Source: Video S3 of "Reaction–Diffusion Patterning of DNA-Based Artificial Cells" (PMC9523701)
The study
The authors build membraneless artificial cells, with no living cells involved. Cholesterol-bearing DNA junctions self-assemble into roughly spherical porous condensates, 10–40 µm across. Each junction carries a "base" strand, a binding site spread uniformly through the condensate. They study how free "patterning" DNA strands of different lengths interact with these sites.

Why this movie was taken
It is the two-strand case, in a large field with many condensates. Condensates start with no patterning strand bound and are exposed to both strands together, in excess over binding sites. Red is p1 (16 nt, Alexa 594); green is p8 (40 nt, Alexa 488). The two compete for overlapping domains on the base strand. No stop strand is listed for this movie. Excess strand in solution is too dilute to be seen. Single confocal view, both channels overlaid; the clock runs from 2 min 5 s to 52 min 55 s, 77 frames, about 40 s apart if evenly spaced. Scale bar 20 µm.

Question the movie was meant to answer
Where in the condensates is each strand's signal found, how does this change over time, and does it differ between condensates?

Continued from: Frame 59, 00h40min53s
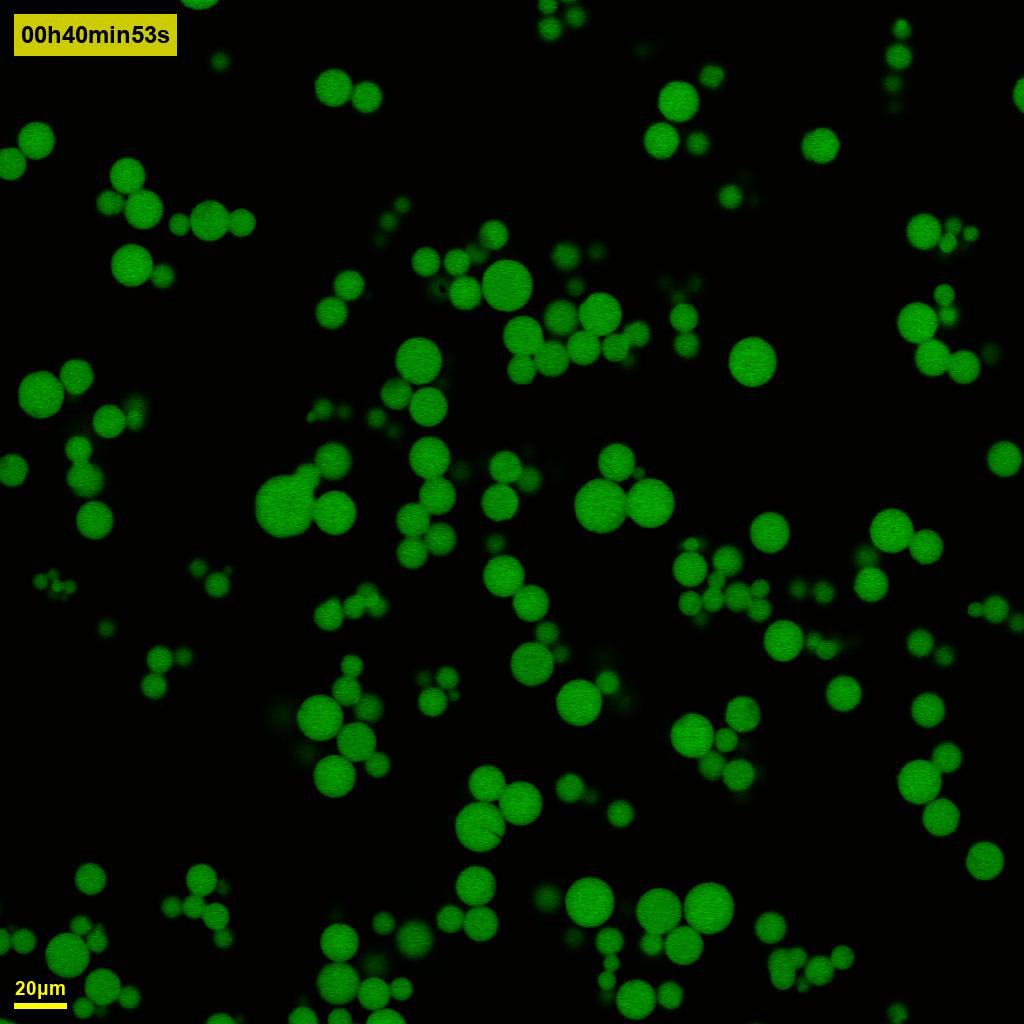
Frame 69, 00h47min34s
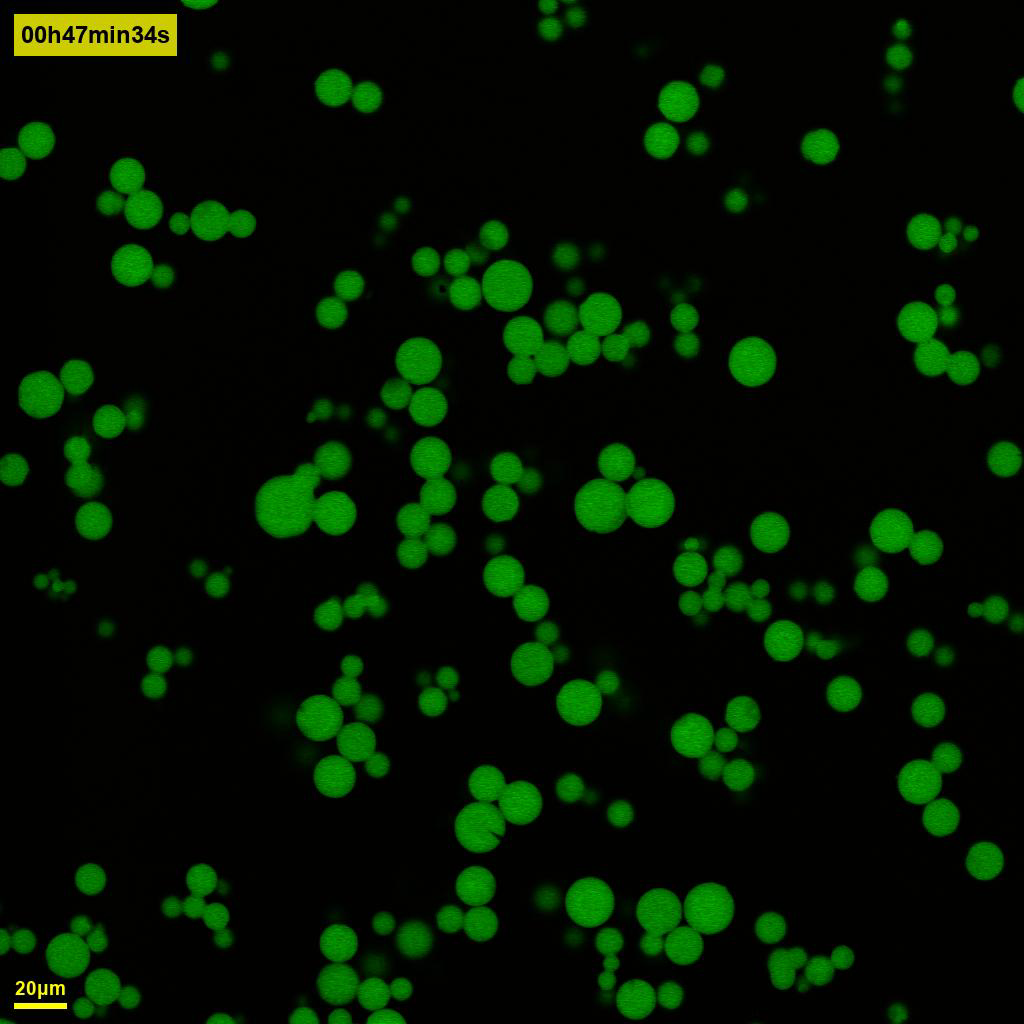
The strand exchange stays complete: p8 fills condensates of every size evenly and no p1 compartment returns. The plateau has now lasted more than 13 minutes, apart from the slow, even fading of p8 signal that is probably bleaching. That makes a late p1 recovery still less likely, although the overlay could miss a weak residue.

The clear changes are mechanical. In the three-member group below the centre of the field, the crack in the lower condensate opens from a thin slit into a wedge, widest at the surface and tapering inward. The junction network is probably releasing stored strain, perhaps from its attachment to its two partners, though a slight rotation could also bring a wider part of the crack into the confocal plane. The gap stays dark because it lacks base strands to concentrate p8. Its faces remain p8-rich and do not round off or reseal, which strengthens the gel-like reading.

A second, smaller defect appears late in the interval: from about 45 min a shallow notch marks the surface of the condensate at the right edge of the field. It has no visible partner, so attachment to neighbours cannot be the only source of such gaps. Most other condensates keep their shapes.

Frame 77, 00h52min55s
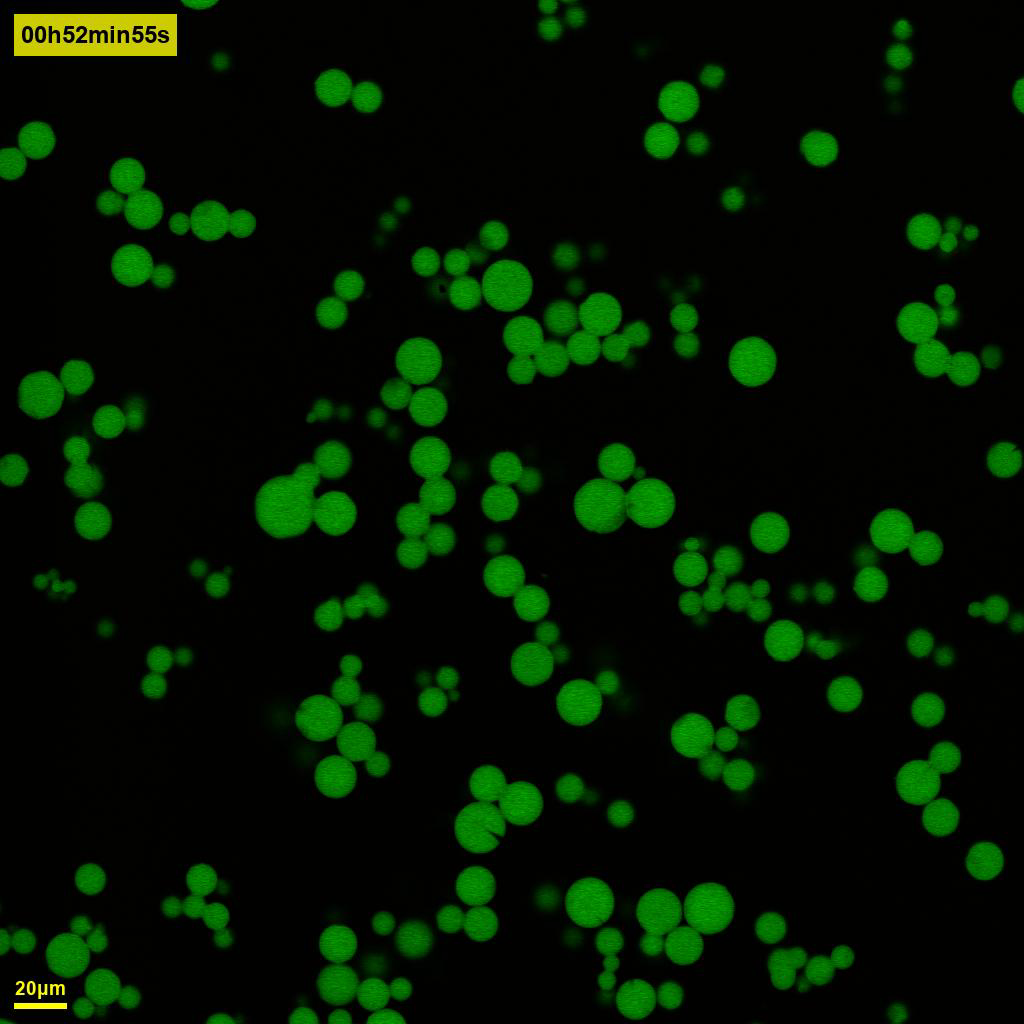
The strand contest ends as it has stood since about 29 minutes: p8 fills condensates of every size evenly, with no visible p1 returning. Size and supply set when each converted, not its final composition, so without a stop strand the concentric compartments lasted only while exchange was running.

The junction network, however, shows further gaps. In the fused pair, a small dim patch develops at the neck from about 49 min and persists. The notch in the condensate at the right edge of the field becomes deeper, and it also moves about 30° round the surface, so this condensate is probably rotating and carrying the defect with it. The flank of the fused pair's left lobe beside the neck dims as well, which hints that the pair is tilting. Some of these changes may therefore be existing defects turning into the confocal plane rather than fresh cracks. The older wedge below the centre of the field stays open without rounding or resealing, again as expected of a gel-like network. Strain between attached partners could explain the neck, but the right-edge condensate has no visible partner, so internal stress is also possible.

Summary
Cholesterol-bearing DNA junctions form porous condensates whose base strands capture patterning DNA diffusing in from solution. By 2 min 5 s the two strands had separated: p8 formed a thin surface shell, while p1 was loading a broad zone beneath it and had hardly reached the centres of large condensates. p1 then rose through the whole interior as a broad gradient and finished its first pass by about 5 min in most condensates, and by 7 min 26 s in the biggest. From about 3 min 25 s in the best-supplied condensates, and by 5–6 min in practically all, p1 fell at the rim as p8 advanced, probably by strand exchange. The p1 cores shrank by roughly half a micrometre of radius per minute and later dimmed. Small condensates became almost wholly p8 by 6–10 min, most mid-sized ones by 12–15 min, and the biggest by about 29 min. p8 then stayed even, apart from a slow uniform fading that is probably bleaching, to 52 min 55 s. The likely logic is that the short strand arrives first and the long one holds its sites better, so without a stop strand the compartments are transient; in the same study's three-strand movie with a stop strand, layers last for nearly nine hours. Late cracks suggest a gel-like network.

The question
The movie answers this clearly for location and timing, but only partly for mechanism. p8 starts at the rim and p1 inside (2 min 5 s). p1 then fills the centres beneath a p8 shell (4 min 45 s), the cores contract (10 min 6 s), and p8 occupies essentially everything (27 min 30 s), with no visible p1 at 52 min 55 s. Condensates differ mainly in timing. Radius explains most of it: the centre is half converted at about 5–6 min for radii of 3–4.5 µm and at about 18 min for 8.5–9.5 µm. Better-exposed condensates convert sooner, crowded ones lag, and necks between fused partners keep p1 longer than nearby surfaces. Their final state is the same. A single-plane overlay cannot exclude weak residual p1, measure bound amounts or prove displacement, and loading before 2 min is unseen.

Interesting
First, the network cracks late. A slit appears at about 29 min 30 s, just as the strand exchange ends, and opens into a wedge by 47 min 34 s. A notch follows in a right-edge condensate from about 45 min, and a dim gap at the fused neck from about 49 min. A gel-like network could be releasing stress, possibly from loading longer strands, but no similar wedge opened in the sampled frames of the same study's single-strand movie, up to 110 min. The wedge is clear, its cause unknown; the notch moves round its condensate, so rotation may reveal rather than create some gaps. Z-stacks, a strand-free control and FRAP of labelled junctions would test this.

Second, similar-sized condensates convert at different times. Crowded ones are later, which fits depletion by neighbours, but loading of both strands also runs ahead on one side of the field, so uneven delivery from solution contributes. I am moderately confident that both act. Stirring, flow or varied spacing should reduce or change the lag.

Third, p8 does not seem to be slowed much by having to displace p1. In the single-strand movie, an Alexa 488 strand entering empty condensates also forms a sharp, slowly thickening shell, and takes about 20 min to fill condensates of similar radius (9–9.7 µm). Passage through the pores with capture may therefore set the pace, with exchange fast by comparison. In other DNA condensates, strands that bind as they enter also form sharp fronts that advance linearly in time (PMC12373509), though that mechanism depends on the network changing state. Confidence is moderate to low, since strand identity and concentrations may differ between the movies. Separate-channel radial profiles and matched runs with and without p1 would test it.

